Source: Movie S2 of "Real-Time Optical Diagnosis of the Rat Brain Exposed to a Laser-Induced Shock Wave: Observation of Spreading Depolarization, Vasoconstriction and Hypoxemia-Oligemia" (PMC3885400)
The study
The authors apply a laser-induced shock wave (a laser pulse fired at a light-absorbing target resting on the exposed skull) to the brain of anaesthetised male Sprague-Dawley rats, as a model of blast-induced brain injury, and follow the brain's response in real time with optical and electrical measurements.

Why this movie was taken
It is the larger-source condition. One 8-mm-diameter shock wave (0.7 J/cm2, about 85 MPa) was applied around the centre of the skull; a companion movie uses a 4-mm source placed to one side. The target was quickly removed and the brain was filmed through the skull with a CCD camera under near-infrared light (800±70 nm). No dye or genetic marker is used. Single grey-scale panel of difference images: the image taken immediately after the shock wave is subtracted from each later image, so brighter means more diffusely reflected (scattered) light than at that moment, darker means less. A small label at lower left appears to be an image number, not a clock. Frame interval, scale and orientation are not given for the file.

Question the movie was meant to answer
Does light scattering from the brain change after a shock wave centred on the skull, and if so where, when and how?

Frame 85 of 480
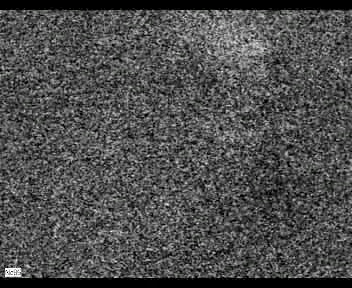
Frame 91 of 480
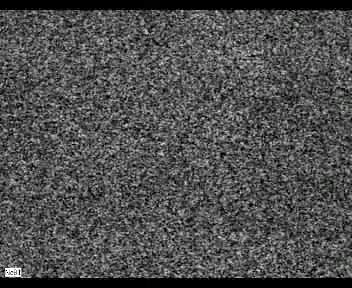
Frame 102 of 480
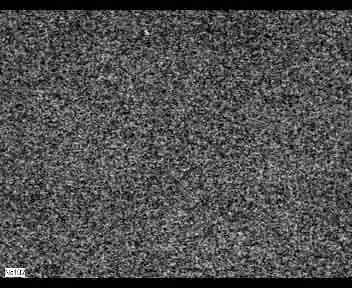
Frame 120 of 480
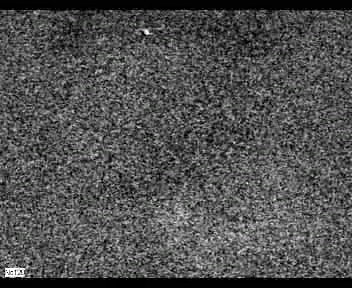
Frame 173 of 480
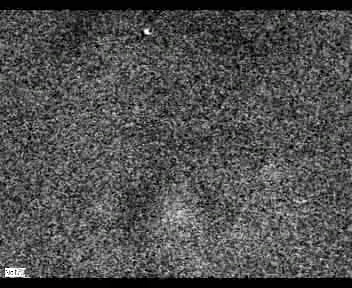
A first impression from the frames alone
A fixed bright focus brightens well before any wave leaves it, and it is not at the field centre. Seen: a faint brightening near the midline becomes a compact focus by about 120 and strengthens in place; outward bands are distinct only from about 150. Inference: this may be an incubation stage, with local vasoconstriction, dendritic injury or K+ build-up crossing threshold later, or a pressure hot spot where shock reflections converge. It could also be a venous or sinus signal that only marks the place between the two ignition sites. The delay between insult and wave is not explained by the background.

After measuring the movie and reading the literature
Midline bright spot: real, but its cause is open
In one rat, a fixed bright spot on the brain midline grows for at least half a minute before spreading waves become visible beside it after a shock wave, but the movie cannot show when the spot began, whether the waves start from it, or what tissue it is.

The missing test comes first. I had argued that the waves start from two sites beside the bright focus. A recovery simulation now shows that this fit cannot decide: one midline source spreading faster sideways returns apparent lateral sources at x 131-136 and 219-222, about where the data put them (136-141 and 213-215). Only a source at the focus with equal speed in all directions is rejected (held-out error 6.6-15.7 s against 2.8-4.4 s). A midline source with direction-dependent speed and free front-back position does better than the free source in 2 of 4 comparisons. No sham, flow, K+ or histology exists for this movie.

What is seen, in one animal: a bright focus stays at (178,215), rises from 16 to 58 grey levels against 3.6 for random patches, and survives a change of reference. It never falls below background, dips slightly near frame 215, then lengthens into a midline stripe.

Timing is weaker than reported. Frame 94 is the blank subtraction reference, by my panel matching about 32 s after the shock, following a large settling transient. The focus is already rising there, so its start is hidden. Dark flanks are detectable at frames 125-131 and outer bright fronts at 144-146, not only from about 150. A visible lead of about 30 s over the first dark flank remains.

The focus is off the frame centre but, by Fig. 5B's drawn circle, inside the target and about 1.3 mm from its centre.

My best guess, about even odds, is a static midline signal from vessel, sinus, bone or fluid, because travelling fronts turn dark and the focus does not. Against that, a small dip exists and the authors note that blood flow and swelling both alter scattering. An ignition zone launching at 35-73 s is the main rival (about 30%) and would leave little incubation. Incubation itself is untested (about 8%).

The companion movie does not repeat it: 6 of 7 midline positions darken early, and the seventh later gains a small bright spot. It differs in animal, source and site, so this is weak evidence.

The paper reports the posterior origin and plots the focus in Fig. 5B without comment. Bilateral waves after closed-skull impact are known in mice, 16 of 18 animals. The group's follow-up, PMC6975192, was unavailable. What is left is an unexplained early midline signal in one of two movies, of modest interest.

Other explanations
1. The focus is the ignition zone, wave launched from it with faster sideways spread (about 30%). For: central between the two fronts; an anisotropic midline source with free AP position has held-out error 4.8, 3.8, 4.7, 2.7 s against 4.4, 4.2, 2.9, 2.8 s for free sources, i.e. better in 2 of 4 comparisons. Against: no dark phase at the focus; anchored exactly at the focus the errors are 4.8-7.2 s. Fitted launch at 35-73 s overlaps the visible growth, so incubation would be short or none.
2. True incubation at the focus (K+, dendritic or vascular) (about 8%). For: growth precedes the first dark flank. Against: start censored by the reference; nothing measures K+, flow or injury.
3. Pressure hot spot from converging reflections (about 4%). For: midline and inside the target footprint. Against: untested; no pressure map.
4. Fluid, gel or lighting settlement (about 8%). For: large settling patches before and after f94. Against: the focus outlasts them, and the later stripe develops during wave passage.

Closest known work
Nearest independent paper opened: PMC6893232 (keyword passages). Closed-skull impact in mice: 16 of 18 animals with a depolarization had it in both hemispheres, originating near the impact site. Same: bilateral waves after an insult through the skull. Differs: mouse, impact, blood-flow imaging; no static midline scattering focus in the passages read.
PMC3885400 (source, opened): same data; posterior origin reported and focus plotted. Left as new: only that the unremarked focus is already growing before the plotted panels.
PMC8177106 (keyword passages): behaviour and histology after the same kind of shock wave; no ignition imaging in those passages.
PMC6975192 (not available): the same group's multispectral follow-up; it may already explain the midline signal.
PMC8584184, PMC11816831: abstract openings only.

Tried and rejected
Withdrawn from my first draft: that two lateral sources are better supported than a midline one. The simulation in a check shows the free fit cannot tell them apart.
Duplicate frames: none except blank frame 94. Drift of the peak: within 1-2 px. Saturation negligible. Fine-noise level steady at 30-31 from f98 to f130, so gain is comparable there.
Not used: thresholded centroids after f122 (merging patch); sector regressions contaminated by inner-radius outliers (2.3, 4.5, 5.0 mm/min); bright-front source fits (median error 7-12 s on the left, too few points on the right).
Fitted centres also move with threshold (left 129-141, right 214-221).
Nine literature searches gave no report of such a focus; not proof of absence.

